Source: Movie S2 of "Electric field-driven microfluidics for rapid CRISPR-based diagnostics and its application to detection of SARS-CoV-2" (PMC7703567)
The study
The authors use isotachophoresis (ITP), in which an electric field focuses molecules of intermediate mobility at the interface between a leading and a trailing buffer, to run a CRISPR-Cas12 assay for viral nucleic acid in a glass microchannel about 90 µm wide and 20 µm deep.

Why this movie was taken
It shows the on-chip detection step for a SARS-CoV-2 positive control; a separate movie shows a negative control. There are no cells. The channel holds Cas12-guide RNA, DNA pre-amplified off-chip by RT-LAMP, and a short single-stranded DNA reporter carrying the fluorophore FAM and a quencher. Green is reporter fluorescence, which is released when the reporter is cut; it is drawn on a white background. Single panel, epifluorescence microscopy. The printed clock is minute:second, 00:00 to 04:59; scale bar 0.5 mm. The methods give imaging every 30 s, but whether this applies to this movie is unsure. The target gene and objective are not stated for this movie.

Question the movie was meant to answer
Does reporter fluorescence in the channel change during the run, and if so where and when?

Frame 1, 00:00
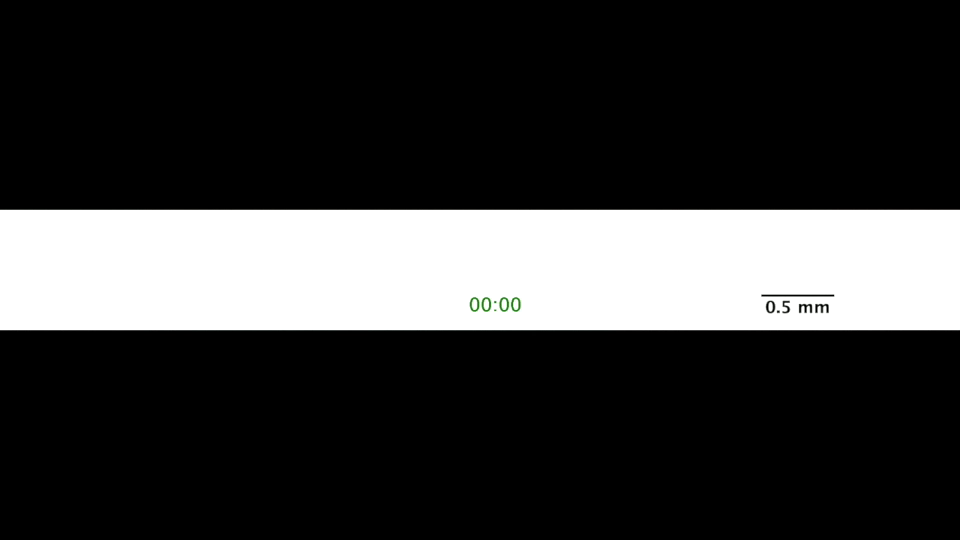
Cas12 and its guide RNA form a programmable DNA sensor. When the guide pairs with a matching DNA sequence next to a short PAM motif, Cas12 cuts that target, and its nuclease site then stays open and shreds nearby single-stranded DNA of any sequence; this trans-cleavage is known from earlier biochemistry. Here the bystander is the FAM-quencher reporter: intact, its fluorophore is held dark; once cut, FAM separates from the quencher and shines. The targets are copies of a viral sequence already made by RT-LAMP, so the chip performs recognition and readout, not amplification.

The electric field should gather Cas12-guide complex, target DNA and reporter into a narrow zone between the leading and trailing buffers. Concentrating them in so small a volume should speed both target binding and reporter cutting. The run asks whether this positive control activates Cas12, and where and when the cut reporter appears.

At 00:00 the channel shows no detectable reporter fluorescence anywhere in the field, so any reporter in view is still largely quenched, or too dilute to register. The frame cannot separate these possibilities, nor show whether the focused zone has formed or entered the view, since uncut reagents are essentially invisible here.

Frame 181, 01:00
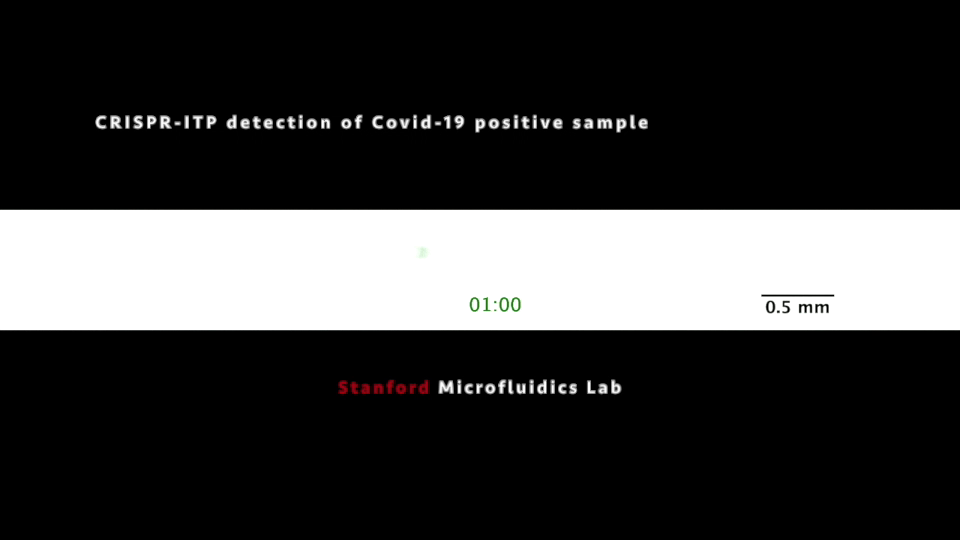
The focused ITP zone has become detectable and is moving down the channel, carrying unquenched FAM with it. A barely visible reporter signal appears near the upstream end of the view at about 00:07, and by 00:29 it occupies a short plug nearly as wide as the channel. Its total signal roughly doubles again by 01:00, far more than the slightly stronger illumination toward mid-view would give. The zone slows from about 60 to 47 µm/s over the first 40 s, perhaps because resistive trailing buffer is filling the channel behind it and weakening the field. It stays compact rather than smearing out, as expected if the field keeps returning stray reporter to the moving boundary between the buffers.

Cas12 activated by the viral sequence is probably starting to cut reporter inside this zone, where enzyme, target and reporter are crowded together; the rest of the channel remains dark. Intact reporter piling up with imperfect quenching could contribute. In the paper's negative control, however, the zone is scarcely detectable this early, which favours cutting, although the two movies may not share a display scale.

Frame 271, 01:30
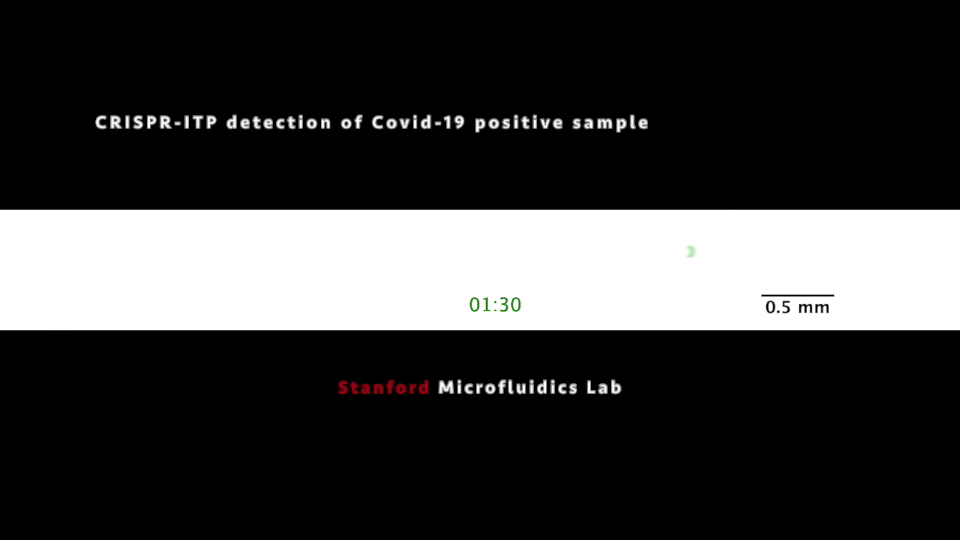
The ITP zone abruptly speeds up and tightens, and unquenched FAM keeps building up inside it. At about 01:08 its speed jumps from about 47 to 70 µm/s within a few seconds and then holds. At the same moment the plug shortens by about a fifth and its signal rises by about half. A stronger field would do all of this, because it drives the boundary faster and squeezes the focused molecules into a thinner zone; a change in applied voltage is likely but not shown. Part of this rise is therefore the same fluorophore packed more tightly.

After the step the plug keeps its length while its signal grows by about a third by 01:30, which fits Cas12 continuing to cut reporter as the crowded reagents travel together. Reporter newly swept into the zone could still contribute. No signal appears ahead of it or trails behind.

The forward-bulging crescent, faintly present since about 00:30, is now sharper. Electroosmotic flow along the glass walls could bow the buffer boundary, but the zones in the paper's negative control and reagent co-focusing movies are plugs without arms. Bowing is therefore not a fixed property of the assay, and something in this run's contents or conditions probably shapes it.

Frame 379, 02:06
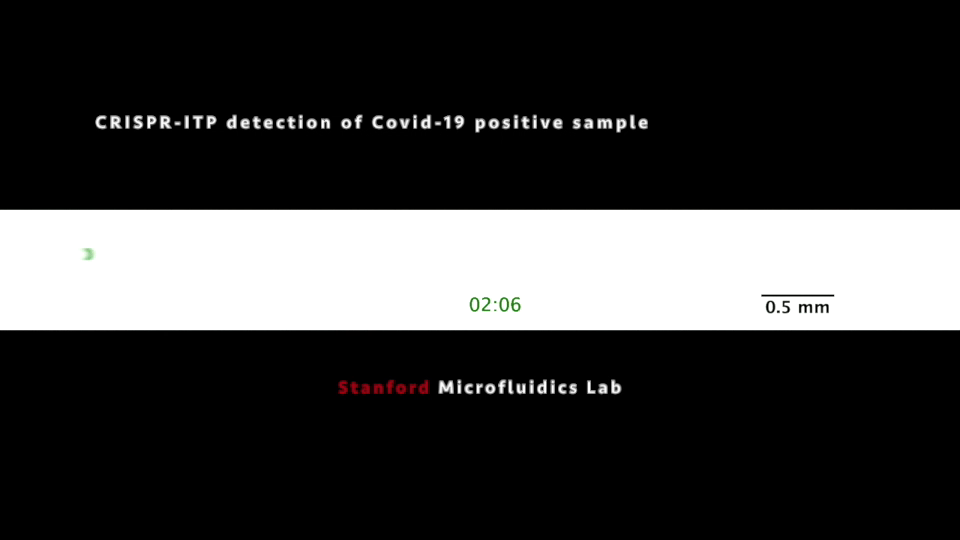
The ITP zone keeps accumulating unquenched FAM, most simply explained by target-activated Cas12 that goes on cutting reporter as it travels. The total signal rises nearly twofold between 01:30 and 02:06, while the zone stays between one and one and a half channel widths long. Delivery of intact, imperfectly quenched reporter from the buffer ahead could still add to the rise. In the paper's negative control the zone remains scarcely detectable at this stage, so that share is probably small, though display scales may differ.

The zone passes out of view at about 01:56 and reappears at the upstream end at 01:58, slightly shifted across the view, so the view was moved along the channel. It is already brighter soon after re-entry than when it left, at similarly lit edges of the field, so this gain is not an effect of uneven illumination. It then advances about 0.45 mm in 6 s, near 77 µm/s, slightly faster than the 70 µm/s before. FAM is strongest along the curved front and its arms trailing beside the walls, so the products stay held in the same crescent.

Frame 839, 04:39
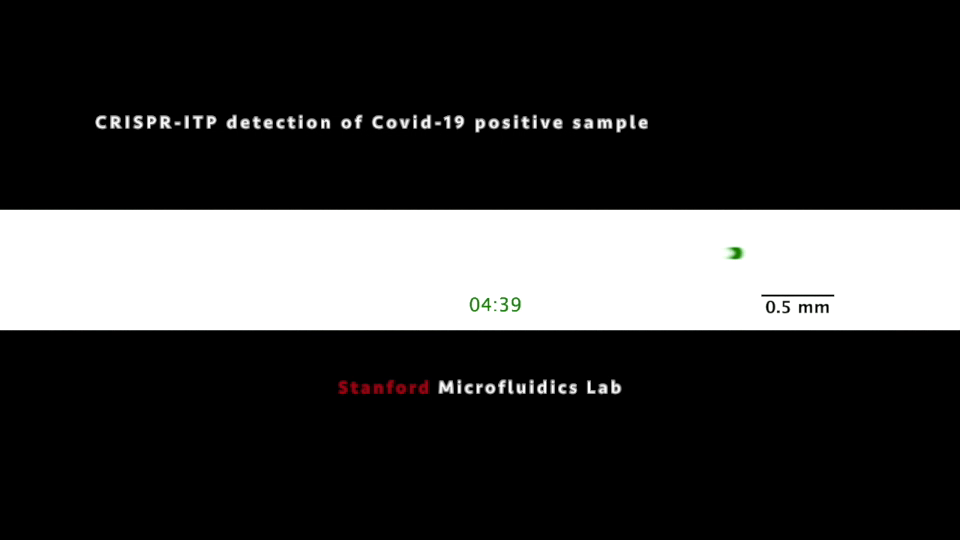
The ITP zone has accumulated far more unquenched FAM than at 02:06, about three times as much, the strong rise expected if target-activated Cas12 keeps cutting reporter as the zone travels. In the paper's negative control the zone becomes detectable in this period but barely stands out from the channel background. Accumulating intact reporter or slow background cutting therefore probably adds only a little, though the two displays cannot be matched exactly. The rest of the channel stays dark, so the fluorescent products appear to remain focused instead of being left behind.

The zone leaves the view again at about 03:26 and re-enters within a second or two, brighter soon afterwards, as the view follows it along the channel. It travels at about 75 µm/s, apart from a dip to about 66 µm/s near 03:40-03:50. From 04:08 to 04:39 the displayed brightness is flat. This does not show that cutting has stopped, because the front is now at the limit of the display and the zone is moving toward the dimmer side of the illuminated field; an earlier flat stretch, from about 02:46 to 03:24, was also in that half of the view.

The crescent deepens and its arms reach farther back along the walls. The zone had already lengthened by about a quarter before the display limit was reached, so some real spreading or stronger bowing accompanies the build-up of product.

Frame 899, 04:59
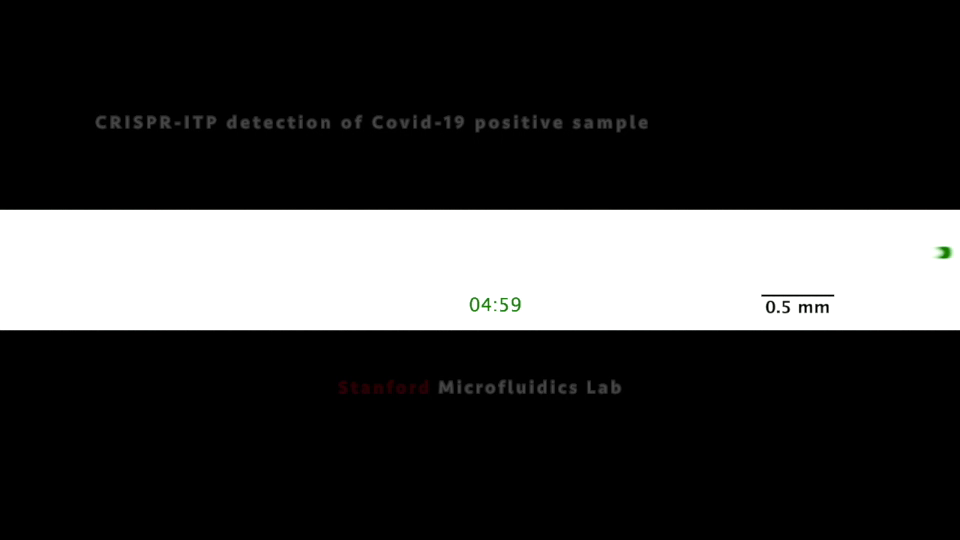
The ITP zone is still carrying a compact load of unquenched FAM as the run ends, so the products of reporter cutting remain focused. From 04:39 to 04:59 it travels about 1.5 mm at a steady 73-75 µm/s, which suggests stable driving conditions over this stretch. The forward-bulging crescent and its arms along the walls keep their length.

Displayed FAM brightness does not change. Because the zone is moving into the dimmer edge of the illuminated field, a flat reading means FAM is probably still rising slowly, and the front is at the display limit, which hides any further gain there. Active Cas12 may be slowing as intact reporter runs short, but these frames cannot show that cutting has ended.

Across the run, reporter signal rises only in this moving zone, from a barely visible plug at about 00:07 to a strong one by about 04:08. The negative-control zone in the paper's companion movie stays close to its background to the end, so most of the signal here probably depends on viral target, through trans-cleavage among the crowded reagents.

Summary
Cas12 carrying a guide RNA recognises matching DNA, here copies made beforehand by RT-LAMP. Recognition unlocks its nuclease site, which then cuts nearby single-stranded DNA, as known from earlier biochemistry [PMC12507515]. Each cut reporter frees FAM from its quencher. ITP crowds the reagents at a moving buffer boundary, which should speed their encounters; the paper's co-focusing movie shows Cas12-guide complex and reporter each gathered into a similar narrow zone.

At 00:00 no reporter signal is detectable. From about 00:07 the ITP zone carries faint unquenched FAM, which brightens through 01:00 as the zone slows from about 60 to 47 µm/s. At about 01:08 the zone abruptly accelerates to 70 µm/s, shortens and brightens together, probably because the field was raised. It keeps brightening through 02:06 and beyond, while the view is moved along the channel at about 01:57 and 03:26. By 04:08 it is strongly fluorescent, and the displayed brightness then stays flat through 04:59. The front is by then at the display limit and the zone is entering a dimmer part of the field, so cutting may continue unseen. Later speed is mostly near 75 µm/s, with one dip. Cut products apparently stay focused throughout. Target-activated cleavage is the likeliest source, with a small contribution from intact reporter or background cutting possible.

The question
Yes, reporter fluorescence increases, and only in the moving ITP zone, roughly one to two channel widths long. It is absent at 00:00, just visible at 00:07, roughly doubles between 00:29 and 01:00 and again by 01:30, nearly doubles again by 02:06, and is about three times stronger still by 04:08. The channel ahead and behind stays dark at this display setting.

The cause is largely answered by comparison with the paper's negative control. There a focused zone travels down the channel too, but it is scarcely detectable at first and later barely stands out from the background. Most of the rise here therefore probably needs viral target. The control zone does brighten a little, so accumulating intact reporter or slow background cutting adds something. The exact share is unknown because the two movies may use different display scales. Late kinetics remain uncertain.

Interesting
1. Cut reporter apparently stays in the zone, with no fluorescent trail. The FAM-bearing fragment probably keeps enough negative charge to remain focused after cleavage. I am moderately sure; the dark background, clipped to nothing in this display, could hide a faint loss. Running synthetic FAM fragments of different lengths alone would test this.

2. FAM brightness seems to level off between 04:08 and 04:59, but I doubt that this is a true plateau. A similar flat stretch occurs from about 02:46 to 03:24, in the same half of the view, and the signal is higher again after the view is moved. Uneven illumination, visible in the negative control's background, explains much of this. Some slowing as Cas12 exhausts local reporter remains possible. Raw intensities corrected for illumination, at lower exposure and with reporter dose varied, would separate these.

3. FAM concentrates along a forward-bulging front, with arms along the walls, and this crescent deepens as signal builds. I am confident of the shape, and that the zones in the negative control and co-focusing movies lack it. Wall-driven flow alone is therefore a weak explanation unless conditions differed between runs. Amplified DNA or cut fragments may alter the boundary or focus slightly behind it; this is a guess. Adding the same amount of unrelated amplified DNA to a control, with and without a wall coating, would test this.

